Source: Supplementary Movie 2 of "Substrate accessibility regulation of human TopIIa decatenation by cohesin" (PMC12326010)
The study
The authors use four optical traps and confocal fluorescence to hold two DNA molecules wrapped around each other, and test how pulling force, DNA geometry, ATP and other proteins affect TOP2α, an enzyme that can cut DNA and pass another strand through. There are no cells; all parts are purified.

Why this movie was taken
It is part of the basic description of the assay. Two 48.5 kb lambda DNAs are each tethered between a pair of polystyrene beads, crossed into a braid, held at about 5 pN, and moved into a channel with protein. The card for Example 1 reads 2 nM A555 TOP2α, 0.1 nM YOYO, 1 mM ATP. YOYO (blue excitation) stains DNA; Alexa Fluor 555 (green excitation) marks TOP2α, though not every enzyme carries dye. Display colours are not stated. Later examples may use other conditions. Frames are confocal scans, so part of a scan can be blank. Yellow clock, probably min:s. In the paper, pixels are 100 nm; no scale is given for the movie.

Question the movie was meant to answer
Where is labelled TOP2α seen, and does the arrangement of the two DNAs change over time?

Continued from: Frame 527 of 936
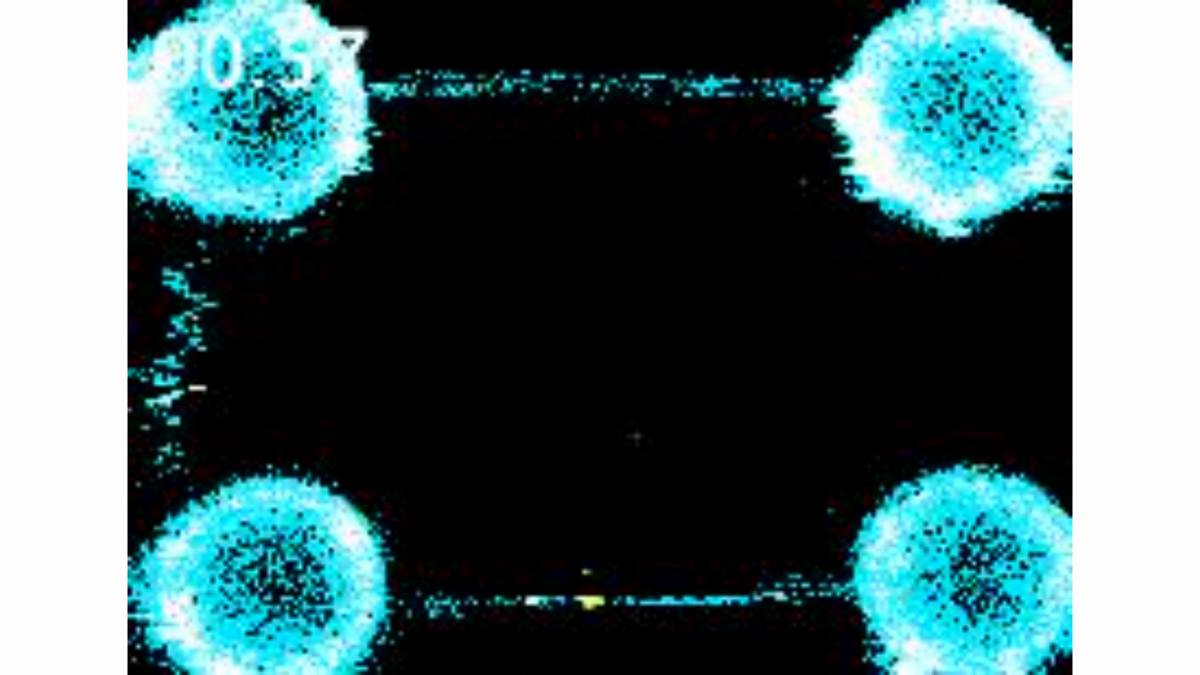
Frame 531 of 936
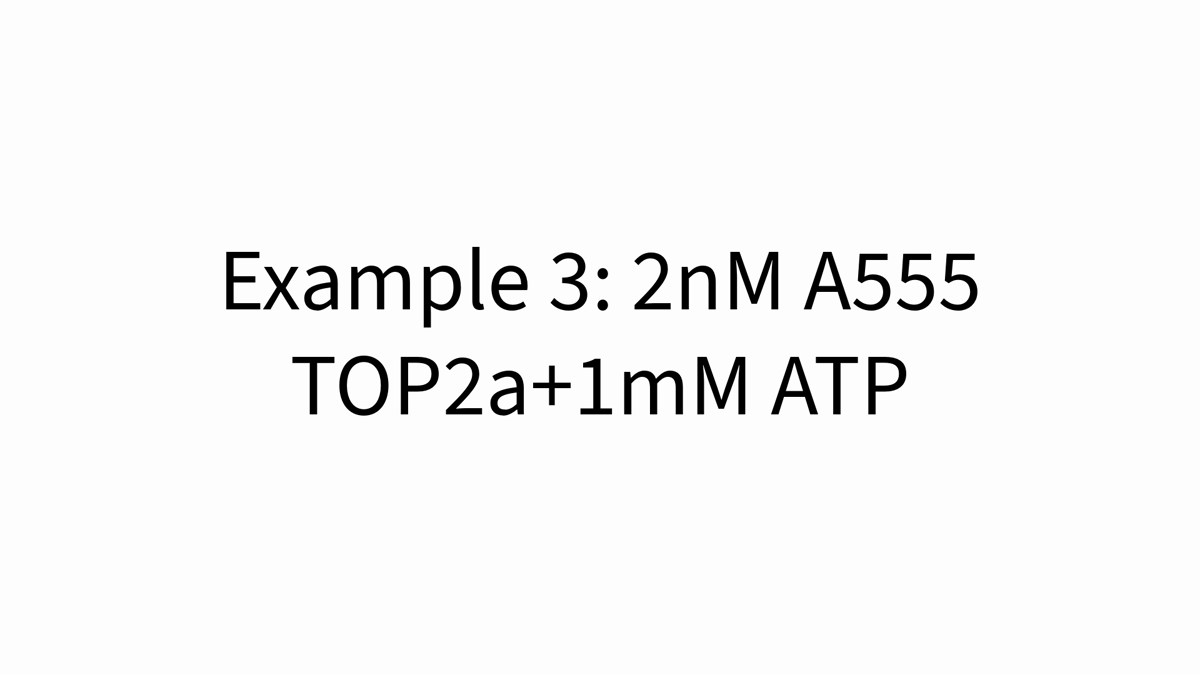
No molecules are in view: the card for Example 3 keeps 2 nM A555-labelled TOP2α and 1 mM ATP but no longer lists YOYO. If the dye was truly left out rather than just omitted from the card, TOP2α will meet unstained DNA. Intercalators lengthen and unwind the duplex, and at higher loading can hinder topoisomerases, while illuminated YOYO can nick or break DNA. A dye-free braid would therefore test whether TOP2α binds the DNA and its crossing without YOYO's help.

The cost is that the DNA paths would be largely invisible. Bound TOP2α would have to trace them, so foci on two separated lines would suggest unlinking, whereas an absence of foci would say nothing about the braid. A555 signal could also be read without YOYO emission leaking into its channel. Example 2 ended at 00:57 with a focus still on the lower DNA, so TOP2α, the original enzyme or a newcomer, remained bound after release.

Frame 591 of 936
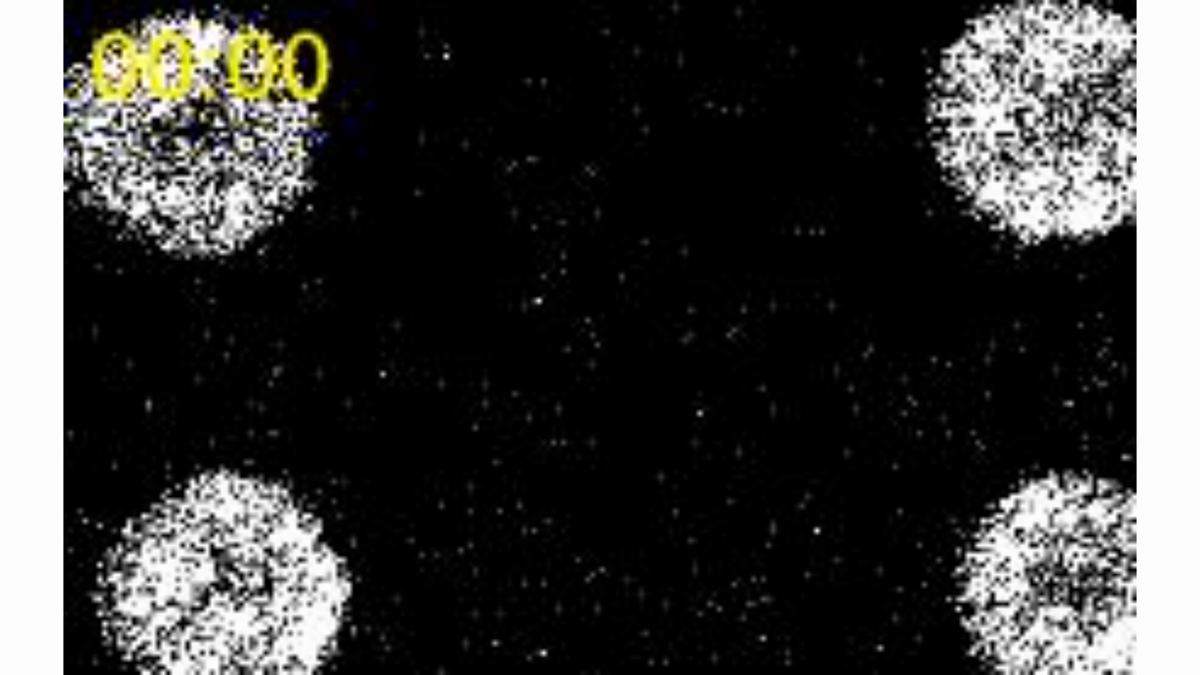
TOP2α has no visible hold on the DNA at clock zero of Example 3, and the DNA itself is invisible. No arm or X shows between the four beads, whereas both earlier pairs showed at least patchy arms at this stage. This supports the card's implication that YOYO was left out, so the missing DNA signal cannot be read as broken or separated molecules. A braid is probably held between the beads, but only bound enzyme can now reveal it.

The scattered specks between the beads are mostly single pixels and follow no line or junction. They are probably stray background photons, perhaps with a few freely diffusing enzymes that cross the scanning spot too quickly to form a focus. Undyed TOP2α could already be bound.

The beads are bright across their whole area without listed YOYO, so autofluorescence or adsorbed labelled protein must contribute here. A stable A555 focus away from them would be the first clear sign of TOP2α on unstained DNA.

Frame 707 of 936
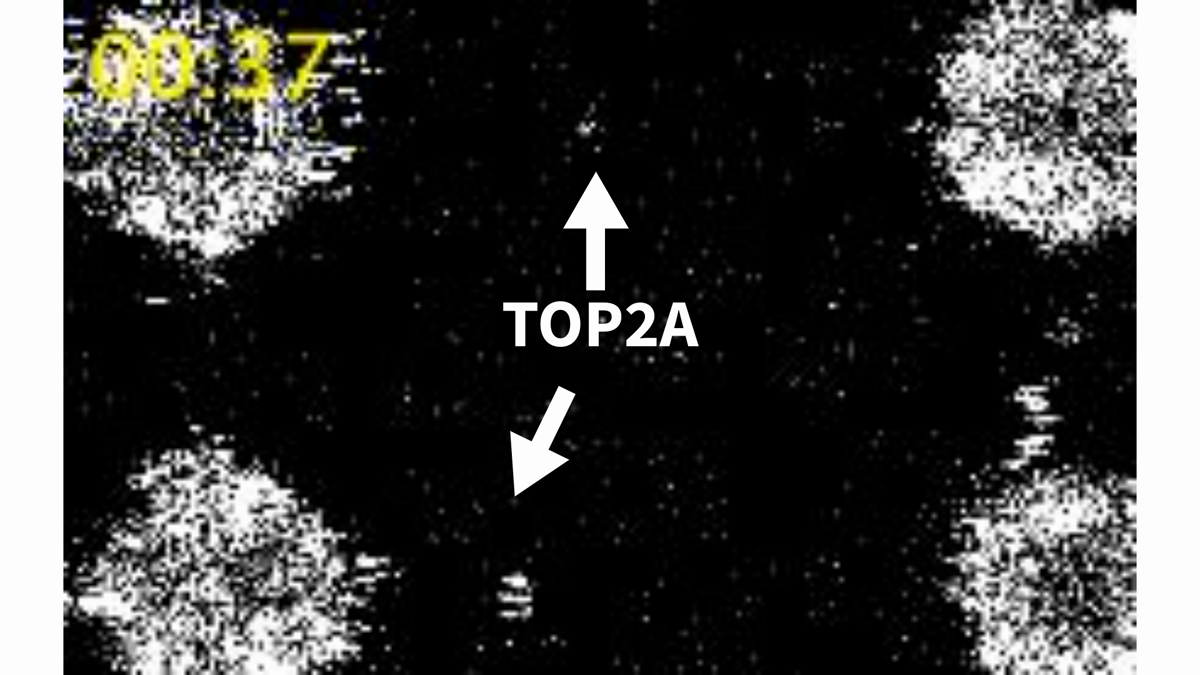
TOP2α binds the unstained DNA, and the braid has most likely been unlinked between 00:22 and 00:25, so neither binding nor release appears to require YOYO. Nothing traces the DNA through 00:12. At 00:18, A555 spots appear around the expected junction, together with a short streak aligned toward the upper right bead, and at 00:22 a fainter streak lies along the line toward the upper left bead. These suggest enzyme on a still-joined X.

The hidden DNAs show their release by how they hold the beads. The two right-hand beads keep one orientation through 00:22. By 00:25 their surface patterns have turned in opposite senses, the upper by about 40° and the lower by about 20°, and they stay turned. Tethers swinging from a diagonal arm to a straight path would do this, and these beads turned in the same senses in Example 1 when the X came apart. Both DNAs therefore probably stayed intact and anchored.

TOP2α then appears on separate paths: possibly near the lower one at 00:25, a spot on the upper one at 00:28, and a lasting focus on the lower one from 00:34, with a faint upper one at 00:37. From 00:18, the bead edges become ragged, and spots persist between the right-hand beads, probably TOP2α on surplus DNA moving in flow.

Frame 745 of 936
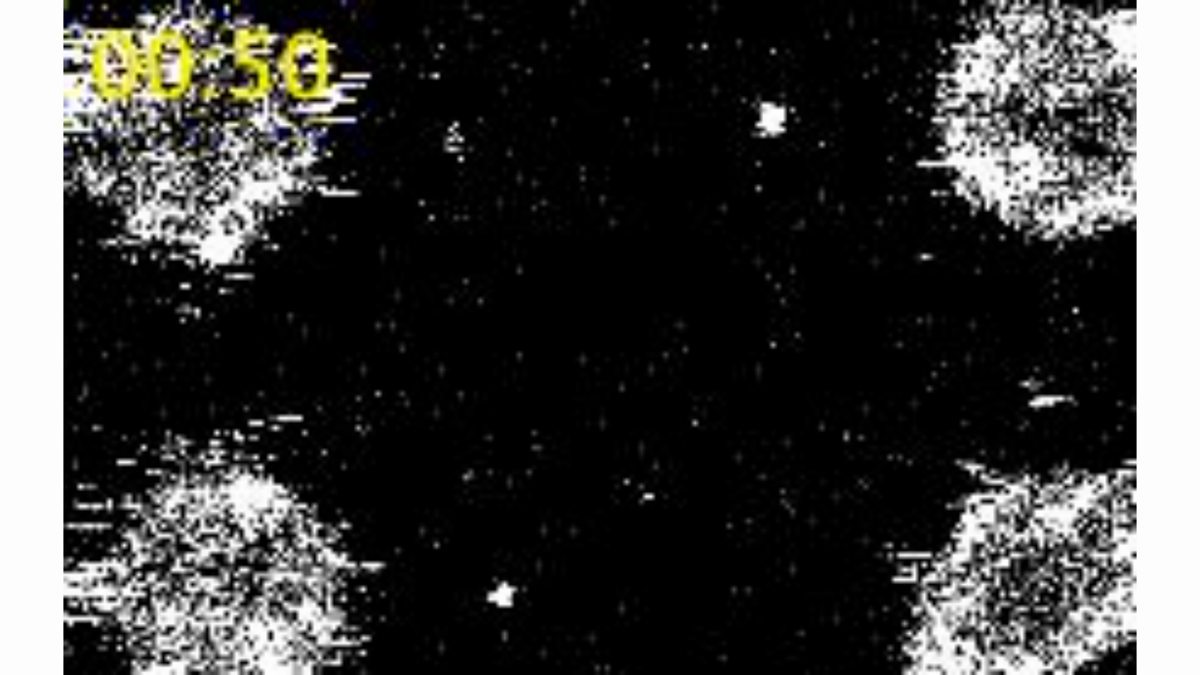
TOP2α now occupies both separated DNAs, and one labelled enzyme or cluster appears to be sliding along its duplex. At 00:44 the upper DNA gains a bright A555 focus near the right-hand bead and a fainter one near the left. By 00:50 the bright focus has shifted steadily toward mid-span, while the faint one only jitters, so movement of the whole DNA is an unlikely explanation. TOP2α is not a known translocating motor, so this is probably one-dimensional diffusion, perhaps biased by flow. Three scans cannot separate these, or exclude rebinding.

The focus on the lower DNA keeps nearly the same place for 13 s, indicating stable binding. The earlier mid-span spot on the upper DNA is absent by 00:40, through dissociation, bleaching or DNA motion.

Foci along two separate paths, with none returning to the centre, strengthen the case for unlinking without listed YOYO. With no crossing left between the molecules, the remaining TOP2α reports binding, not decatenation.

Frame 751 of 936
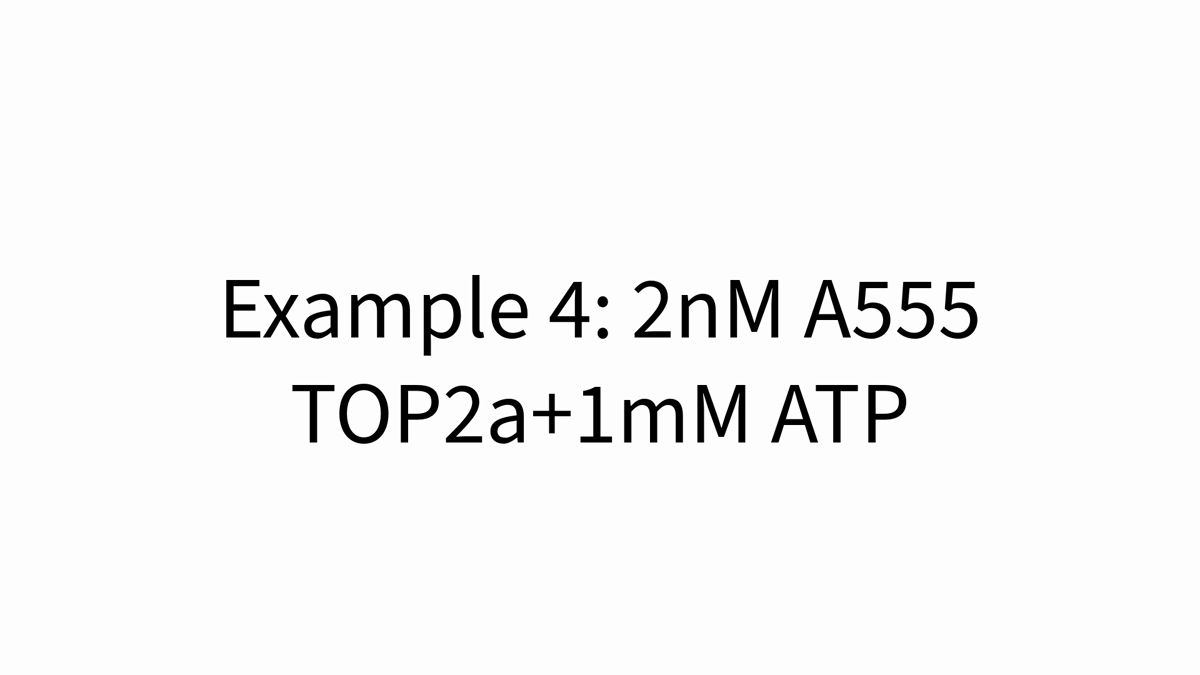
No molecules are in view: the card for Example 4 lists 2 nM A555-labelled TOP2α and 1 mM ATP, again without YOYO. This is therefore a repeat of Example 3, presumably on a fresh DNA pair, and ATP dependence remains untested because no example so far has left ATP out.

The repeat matters because in Example 3 no lasting focus marked the crossing, and release between 00:22 and 00:25 had to be inferred from the turning of the beads and from later foci on separate paths. A lasting A555 focus at the centre, followed by foci on two separate paths, would show more directly that enzyme held an unstained crossing before the DNAs parted. A focus drifting along one path while others stay put would support the suspected sliding.

In the last scan seen of Example 3, at 00:50, TOP2α still marked both DNA paths, so some enzyme stayed bound, or rebound, after the likely unlinking.

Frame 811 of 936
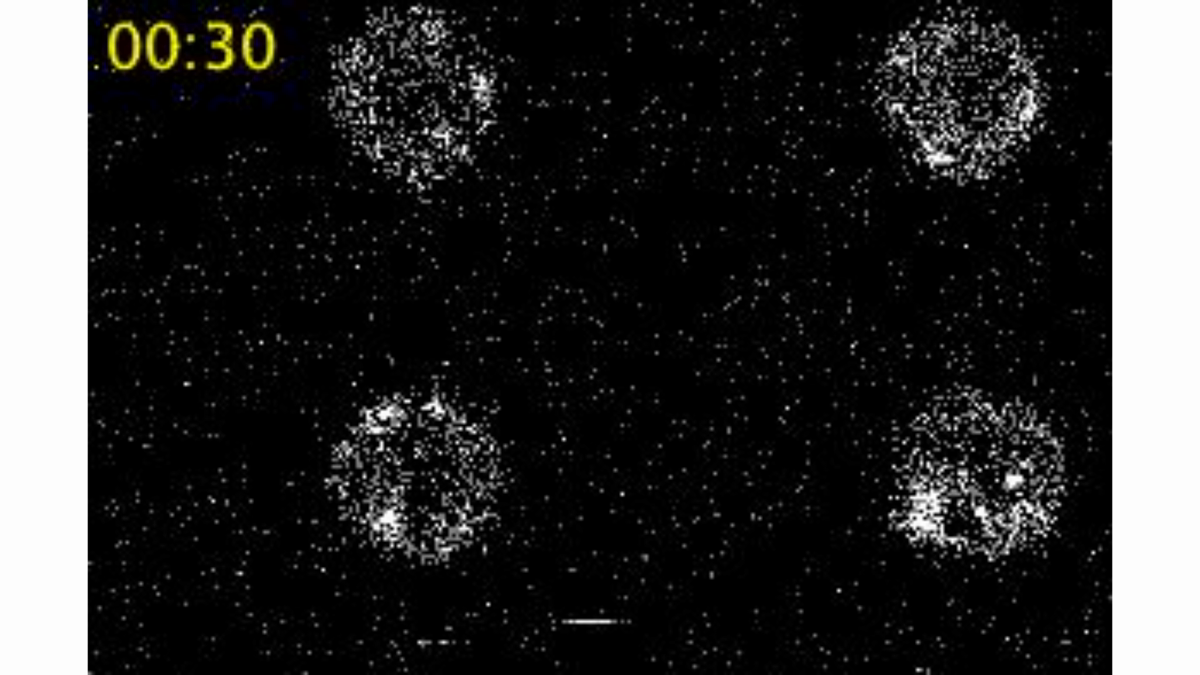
TOP2α has not visibly settled on the DNA at 00:30 of Example 4, the first scan seen here, and without listed YOYO the molecules themselves are hidden. The braid could be intact or already unlinked. The earlier examples were first seen at clock zero, so the first 30 s may have been cut from this one, and binding or strand passage could have happened unseen.

Fluorescent material is nevertheless moving through the solution. A bright streak confined to about one scan line, with a fainter one nearby, lies beyond the lower beads, off the straight DNA paths. This is probably a labelled aggregate or enzyme-coated DNA fragment crossing the laser, because a stably held enzyme should form a compact spot over several lines. Enzyme on DNA swept by flow is less likely but possible.

Bright patches on the beads, strongest on the lower right one, probably mark TOP2α adsorbed to the surface or gathered on surplus DNA there, and say nothing about the braid.

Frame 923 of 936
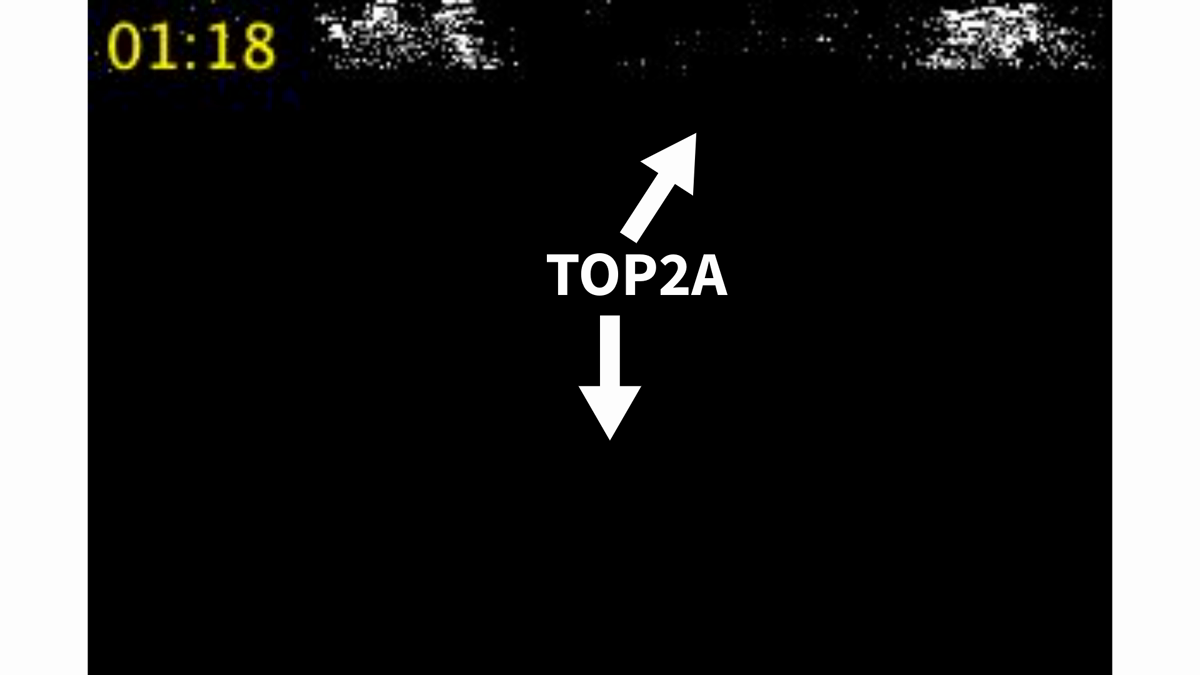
TOP2α most likely unlinked this unstained braid at about 00:54. At 00:48 a faint A555 focus sits at the midpoint of the four beads, where crossed DNAs should meet; none was there at 00:36 or 00:42, so the visible dwell was short, though undyed enzyme could have acted. Bright A555 patches on the beads act as pointers to the hidden tethers. On the upper beads they face diagonally toward the crossing through the 00:54 scan, then by 01:00 face each other along the straight path, a turn of about 35°, close to the angle of an X arm. The lower beads, scanned later in each frame, have already turned by a similar amount at 00:54. Release therefore probably fell within that one scan, and the braid was intact at 00:30.

TOP2α then occupies the separated DNAs. Weak spots mid-span on the lower path at 00:54 and 01:00 strengthen by 01:06, and at 01:12 a brighter focus joins them toward the left. The upper path also carries a focus near its left bead at 01:12, with weaker signal mid-span where the authors point. The upper right bead shifts outward from 01:06, probably taking up slack freed by unlinking. The 01:18 scan stops near the upper beads, so its blank remainder does not mean TOP2α left.

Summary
TOP2α is known to cut one duplex, pass a second through the gap using ATP, and reseal it. Here, two tethered DNAs wrapped around each other gave it a crossing to resolve. In Example 1, a small A555 focus lay at the junction at 00:48, with others on the arms. Between 00:54 and 01:00 the X became two intact, parallel DNAs, and TOP2α foci then built up on both. In Example 2, a focus first seen near the junction at 00:23 occupied it from 00:27 to 00:47. The upper DNA was free by 00:51, both DNAs were visible and separate by 00:54, and a focus remained on the lower one. Examples 3 and 4 list no YOYO, so the DNA paths must be read from TOP2α and from the beads. Beads turned as if their tethers swung from diagonal to straight, between 00:22 and 00:25 in Example 3 and at about 00:54 in Example 4. TOP2α foci then lay on two separate paths, by 00:37 and 01:12 respectively. This suggests unlinking of unstained DNA too.

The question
Largely answered. TOP2α is seen at the crossing, most convincingly in Example 2 (frame 483), and on separated single duplexes (Example 1, frame 281; Example 3, frames 707–745; Example 4, at 01:12). The DNA arrangement clearly changes from a joined X to two separate molecules in Examples 1 and 2 (frames 179–281 and 483–527). In Examples 3 and 4 the change is inferred from bead turning and from faint foci. Strand passage by TOP2α is the best explanation, since both DNAs stay intact, but single passages are not resolved, undyed enzyme could act, and no example here omits ATP or enzyme. In the study's Movie 4, a braid loaded with cohesin first kept its X after a stated 5 min with TOP2α and ATP and then SDS, so an X can persist, though that is not an enzyme-free control.

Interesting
First, in Example 2 a focus stayed at the crossing for about 20 s before release. Human TOP2α unlinked longer braids at about one passage per second, and was thought to wait on one DNA for encounters with the other (PMC3322154). The study's assembly movie shows a single wrap, so one passage may have sufficed; the dwell could then be waiting, an unfavourable crossing geometry or a separate, inactive enzyme. The dwell is clear, its cause unknown. Varying wrap number, ATP and force would test it.

Second, a focus remained on the lower DNA near the former junction, while the upper DNA carried none when first freed. TOP2α may keep its gate segment after passing the other duplex. This is moderately likely, but rebinding is possible. Faster scans, and washing out free enzyme once the focus forms, would help.

Third, one focus in Example 3 shifted along the upper DNA from 00:44 to 00:50, by about an eighth of the bead-to-bead distance, while another kept its place. Sliding could help TOP2α find crossings, but three scans give low confidence. Kymographs on single DNAs without flow, at several salt concentrations, could separate sliding from hopping or drag.

